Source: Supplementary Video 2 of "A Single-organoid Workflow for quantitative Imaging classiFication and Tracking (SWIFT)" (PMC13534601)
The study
The authors build an image-analysis pipeline for brightfield images of organoids. YOLOv8 detects each organoid, SAM outlines it, and a Random Trees classifier in QuPath assigns a shape class from size, shape and intensity measurements. They use it on mouse colon organoids grown in media with different amounts of Wnt and R-spondin1.

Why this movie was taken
It shows the classification step on a time-lapse. Wild-type mouse colon organoids were grown in Medium C (growth-factor-supplemented, with Wnt and R-spondin1 levels adjusted) for 2 days, then imaged in brightfield every 2.5 h for 67.5 h (day 2 to day 5). There is no fluorescence: grey is brightfield, and the coloured outlines and fills are software masks. Yellow is Cystic, cyan Columnar, magenta Budding. The classifier also has Dying and Ignore classes, which are not in the on-screen key. Single panel; the printed clock (h:min) starts at the beginning of imaging. Scale bar 250 µm.

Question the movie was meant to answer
Which shape class is each organoid assigned over time, and does that assignment change or stay the same?

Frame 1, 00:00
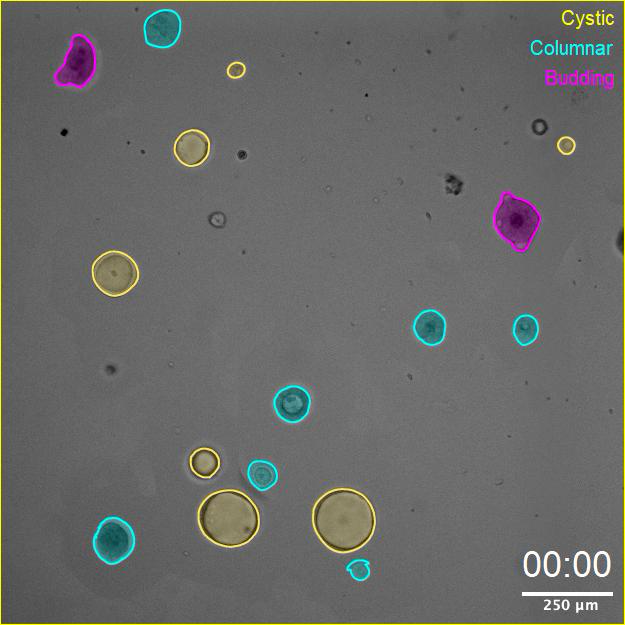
Each organoid is a closed, single-layered colon epithelium grown from adult stem cells, with apical surfaces facing a fluid-filled lumen. In colon organoids generally, Wnt, amplified by R-spondin1, keeps cells stem-like and proliferating. High signal favours thin-walled cysts, inflated by ion and water secretion into the lumen. When signalling falls or becomes uneven, the epithelium tends to thicken into tall columnar cells, and local crypt-like domains push out as buds. The movie asks whether individual organoids keep their form or move between these states from day 2 to day 5.

At day 2 the culture is already mixed, despite a shared medium: seven organoids are classed Cystic, seven Columnar and two Budding. The two largest cysts, about 170 µm across, have clear lumens and thin, smooth, round walls, as expected of an epithelium stretched by luminal pressure. The Columnar organoid above them has a thick wall around a small lumen, so its cells are probably taller and its lumen less inflated. The Budding pair are dense and angular, with short projections that could be early crypts. The smallest Cystic bodies, about 50 µm, may simply be young spheres, since classes rest on shape and intensity rather than cell identity. Several small rings and a dark clump carry no class mask.

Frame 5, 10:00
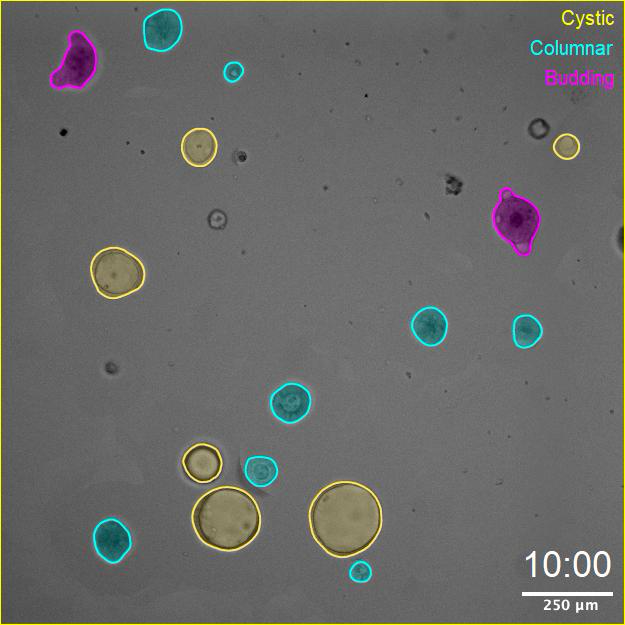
Most cysts keep inflating while the Budding organoids lengthen their projections, so over ten hours existing forms mainly become more pronounced. The largest cyst widens steadily from about 175 to 200 µm, roughly a 1.5-fold gain in volume if it is spherical, and its wall stays thin. Luminal secretion and cell division probably both contribute, though brightfield cannot separate them. The small Cystic sphere beyond the angular Budding organoid grows from about 50 to 70 µm and stays clear, supporting the idea that it was a young cyst.

Another sphere that also started near 50 µm barely enlarges, shows a dark centre, and is reclassified from Cystic to Columnar by 02:30, the only switch so far. Its epithelium may be failing to open a lumen, but at this size the call could rest on a small contrast change.

The angular Budding organoid extends both tips while its body keeps its width, so growth is local, as expected of early crypts; their cell identity is not shown.

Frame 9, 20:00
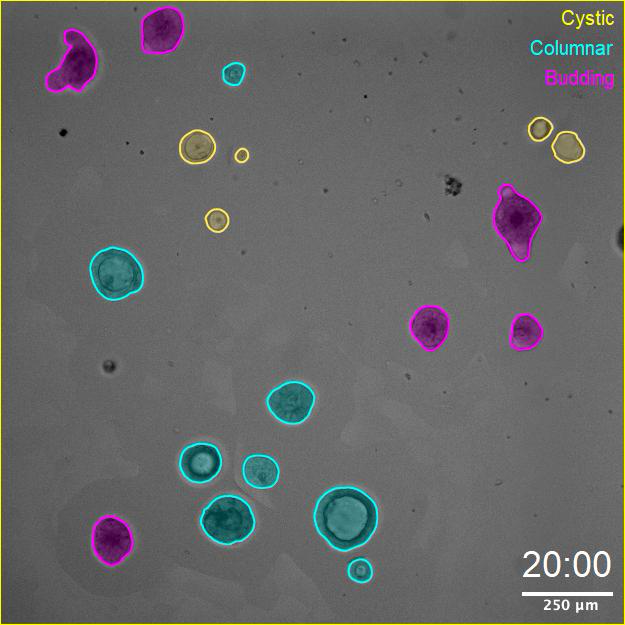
The larger cysts stop inflating and convert to a thick-walled form, reversing the trend of the first ten hours. The second-largest shrinks first, from about 187 to 150 µm (roughly half its volume if spherical), its lumen turns dark and crowded, and it is called Columnar by 15:00. The smaller cyst beside it follows by 17:30, keeping its outer size as the wall thickens inward. At 20:00 two more become Columnar: the largest, narrowed from 200 to about 175 µm while its wall thickens from about 10 to 25 µm, and the isolated cyst on the left, whose wall thickens with little shrinkage. Probably net lumen fluid is lost and, with less stretch, cells become taller; falling Wnt response or a leak could drive this, but neither is visible. In mouse colon organoids, withdrawing Wnt3a thickens the epithelium (PMC7906999).

Four compact organoids switch from Columnar to Budding together at 20:00 with little change in outline. Only one has a clearly paler corner, so most of these calls do not yet show crypt formation. The original Budding pair do extend their tips. Small spheres continue enlarging as Cystic, and rings previously unclassified join them, suggesting that conversion depends on each organoid's maturity.

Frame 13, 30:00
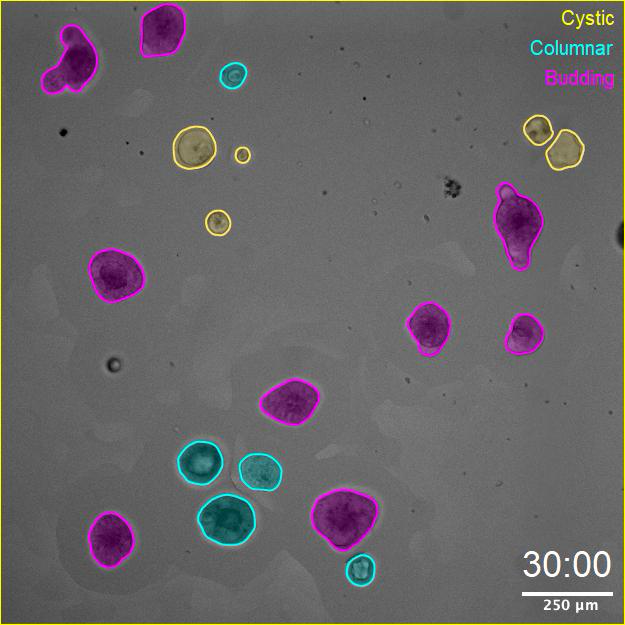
The most mature organoids now move from a thick-walled form toward a budding one, beginning to break spherical symmetry. In the largest, the clear lumen is obscured by 22:30 as the class changes to Budding, while its diameter falls by about 8%. That is about a fifth of its volume if spherical, and the lumen left at 20:00, about 115 µm across, was only about a third. Continued fluid loss could therefore account for much of the disappearance, with inward folding or shed cells hiding the rest. In mouse intestinal organoids, lumen volume must fall at the onset of morphogenesis for crypts to bud (PMC11999871). Its outline later becomes angular, but no distinct bud forms. The isolated former cyst on the left follows by 25:00.

A third, Budding by 22:30, stretches from about 130 to 164 µm mainly along one axis, suggesting local growth. One organoid reclassified at 20:00 now pushes out a small pale cap at one pole, so there the call preceded visible budding; another enlarges the pale corner it already had. The cap is probably an early crypt, perhaps set by local Wnt differences.

Younger cysts keep inflating, the largest from about 100 to 120 µm. The two former cysts called Columnar by 17:30 stay Columnar, so conversion is not synchronous.

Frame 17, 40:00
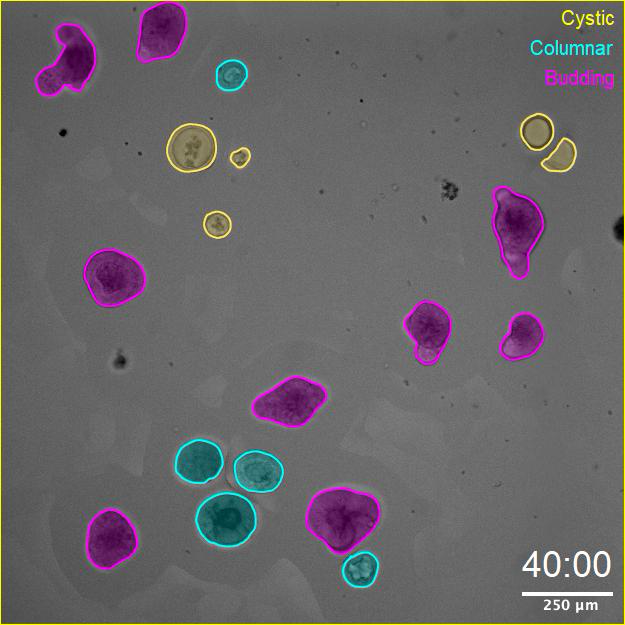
The Budding organoids now turn broad asymmetries into discrete projections, while no organoid changes class. The organoid with the pale cap lengthens from about 148 to 177 µm with little widening of its body, and a neck separates a rounded, clearer bud by 35:00. This strengthens the reading of a crypt-like bud. The spindle-shaped one stretches from about 165 to 210 µm and tapers at both ends, so growth is probably polarised, though cell identity remains unseen. Creases now divide the largest organoid into lobes, consistent with inward folding of the epithelium.

The Cystic class hides opposite fates. The largest remaining cyst grows from about 120 to 137 µm while dark clumps, probably shed cells, gather in its lumen. Of the touching pair, one clears, rounds up and widens from about 72 to 89 µm. Its neighbour becomes irregular, puts out a brief bleb at 35:00 and loses about 40% of its outlined area by 40:00. A leak is possible, but its face toward the enlarging partner shows no wall, so part of it may be hidden rather than lost.

The former cyst above the Columnar cluster loses its bright lumen without shrinking; with its outer size kept, filling or folding explains this better than fluid loss alone.

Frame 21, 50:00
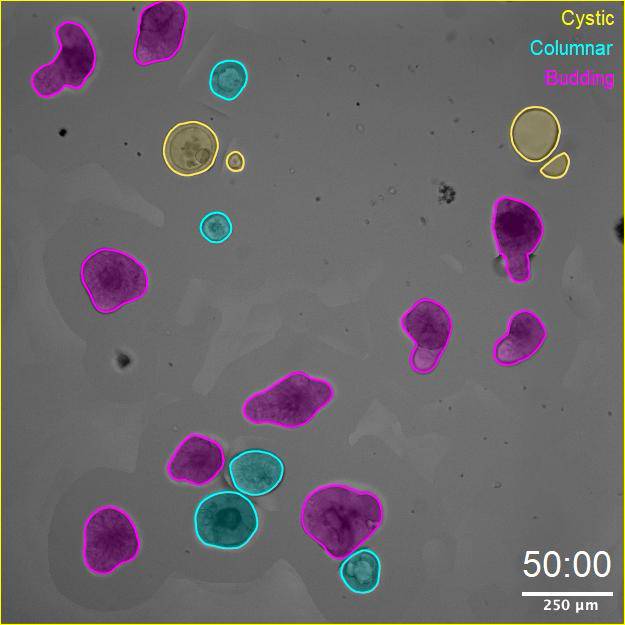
Asymmetric growth continues in the Budding organoids, but one loses a bud, so not every projection persists. The pale-capped organoid lengthens from about 178 to 206 µm as its clear bud becomes a longer finger. The spindle-shaped one reaches about 250 µm. The angular organoid instead draws its upper tip into the body, which darkens, while its lower bud gains a sharper neck. Refractile material beside that neck may be extruded cells, although abrupt breaks in the picture there could also come from merged focal planes. The earlier reading of two stable early crypts now holds only for the lower tip.

In the Columnar cluster, an organoid with no visible lumen becomes angular and is called Budding at 47:30. Here outline and class change together. A small debris-filled cyst becomes Columnar then while still enlarging slightly, so the switch needs no collapse.

The clear cyst of the touching pair inflates from about 89 to 139 µm, nearly fourfold in volume if spherical, probably by luminal secretion with wall stretch. Its neighbour is reduced to a crescent, with a wall on its far side but none where the two meet. The swelling cyst probably hides or compresses part of it, so the outline no longer reports its true volume.

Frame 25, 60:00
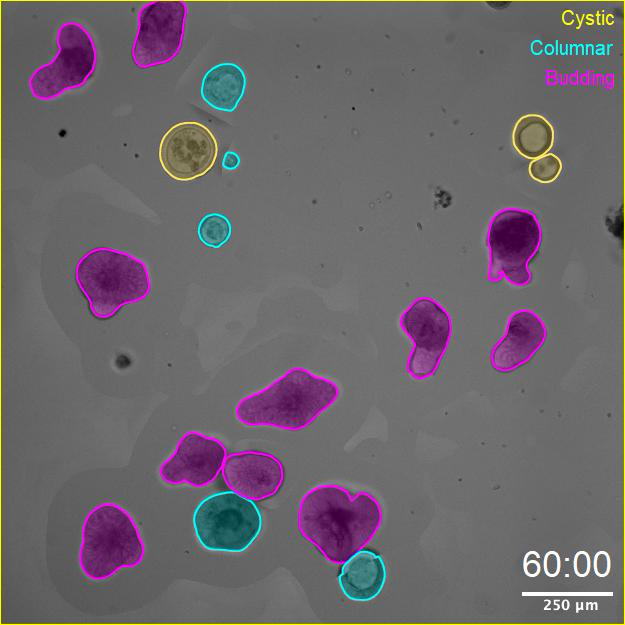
The touching pair reverses its trends, showing how readily a stretched epithelium relaxes. The larger cyst peaks near 154 µm at 52:30, then shrinks to about 115 µm by 60:00, losing over half its volume if spherical while its wall thickens. Its lumen stays clear apart from a dark spot at the wall from 55:00, and its class stays Cystic, so leakage or reduced secretion probably lets cells become taller. As it withdraws, its neighbour's outline fills out from a wedge to a rounder form with wall around most of it. Much of its apparent loss was therefore probably concealment or compression rather than rupture.

The debris-filled cyst nearly stops growing, at about 145 to 153 µm, with its wall slightly thicker than at 47:30.

In the Budding organoids, local growth spreads. The spindle reaches about 280 µm, the pale-capped finger lengthens, and the isolated organoid on the left turns a slight pale bulge into a distinct clear cap. The largest organoid's crease deepens into an outer notch. The angular organoid's lower bud shortens as its body darkens; the projection beside it may be a new bud or the earlier refractile material now included in the mask.

The smallest cyst becomes Columnar by 57:30 without maturing into a large one, and one cluster organoid becomes Budding at 60:00 without a distinct bud.

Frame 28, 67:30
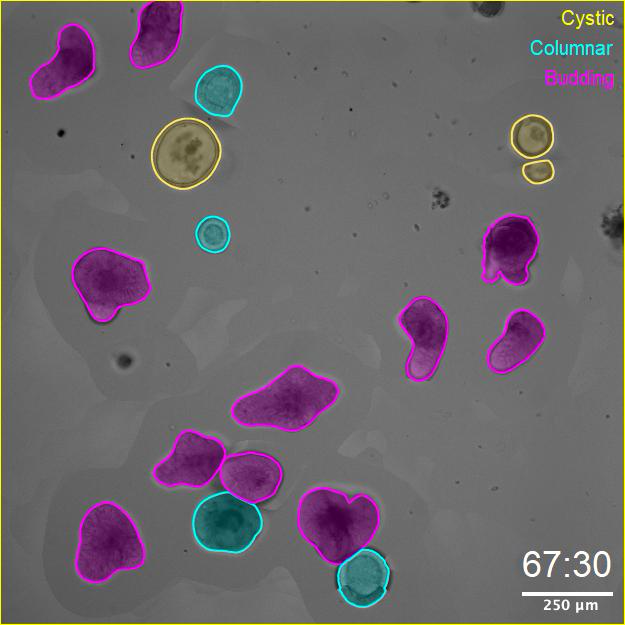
The culture ends its run mostly by extending existing forms: no organoid that stays outlined changes class. The debris-filled cyst resumes inflation, from about 157 to 194 µm, nearly doubling its volume if spherical. Its wall thins from roughly 13 to 8 µm by 65:00, as stretch would predict, so secretion probably outpaces leakage while shed cells persist in the lumen. Its tiny Columnar neighbour, whole at 60:00, is cut to a half-disc when it loses its mask at 62:30, then to a sliver, and is gone by 67:30. Loss starts on the side facing the cyst, so concealment, probably where focal planes are merged, fits better than death.

A Columnar organoid touching the largest widens from about 124 to 142 µm around a broad clear lumen, so this label also covers inflating organoids.

The spindle reaches about 300 µm and the pale-capped finger lengthens slightly. The angular organoid keeps two projections, making simple debris beside its neck less likely. Of the formerly touching cysts, the larger holds near 113 µm and gains a dark clump in its lumen by 62:30, probably shed cells. The smaller flattens again as a small gap opens, so contact alone does not explain its shape.

The final count is three Cystic, four Columnar and eleven Budding, against seven, seven and two at the start. No Budding call has reversed, but conversion remains asynchronous and incomplete.

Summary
Each organoid is a closed colon epithelium whose shape depends on luminal fluid, wall tension and local growth. In colon organoids generally, strong Wnt/R-spondin1 signalling favours thin-walled cysts, while lower or uneven signalling favours thicker walls and crypt-like buds; Wnt3a withdrawal thickens the wall of mouse colon organoids (PMC7906999). This brightfield movie shows the shapes, not the signals.

At 00:00 seven organoids were Cystic, seven Columnar and two Budding. Until about 10:00 most cysts inflated. By 20:00 four had thickened their walls and become Columnar, some shrinking, probably through net fluid loss and cell heightening. From 22:30 to 40:00 many organoids lost spherical symmetry; some extended projections with necks, while the largest lost its visible lumen and became lobed, probably by fluid loss and folding. After 40:00 these asymmetries grew, the spindle-shaped organoid reaching about 300 µm by 67:30.

Exceptions remained: one debris-filled cyst stalled, then inflated to about 194 µm; one of two touching cysts shrank after 52:30; a Columnar organoid inflated around a clear lumen; and a tiny organoid passed out of view. The culture ended with three Cystic, four Columnar and eleven Budding.

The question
Most assignments change, from Cystic through Columnar to Budding, from Columnar to Budding, or from Cystic to Columnar; no change reverses. Comparing 00:00 with 67:30, eleven of the sixteen initially classified organoids end in another class. Of seven Cystic, three become Budding, two Columnar and two stay Cystic; six of seven Columnar become Budding. Both Budding organoids keep their class. Frames 20:00, 30:00 and 50:00 show the intermediate steps.

The movie answers the question clearly for assigned labels, but only partly for biological state. The four Budding calls at 20:00 preceded obvious buds, Cystic includes inflating, shrinking and partly hidden organoids, Columnar includes one with a widening lumen, and the vanished organoid had no mask at the end.

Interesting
1. Size alone does not trigger cyst conversion, and wall thickness is reversible. The debris-filled cyst's wall thickened slightly while growth stalled after 47:30, then thinned as it reached about 194 µm, whereas a much smaller cyst had thickened lastingly by 20:00. Differences in Wnt response, secretion or leakage could explain this. The divergence is clear, its cause unknown. Wnt-reporter imaging with luminal tracers and secretion inhibitors would separate these.

2. Projections can be lost or remodelled. The angular organoid's upper tip, present at 40:00, is gone by 50:00, and the pale-capped organoid's neck has smoothed by 67:30. Buds may be reabsorbed, or necks may widen as the lumens merge. I am fairly confident of the outlines, less so of the mechanism; rotation is possible, and abrupt breaks within some late organoids suggest merged focal planes. Three-dimensional membrane imaging with LGR5 and differentiation markers would test it.

3. Dark clumps persist inside an enlarging cyst, and one appears late in the shrunken cyst of the touching pair. Shed dead cells may accumulate without breaching the epithelium. I am moderately confident about debris, but not its origin. Live caspase and membrane-integrity dyes, plus nuclear tracking, could show whether wall cells are extruded.

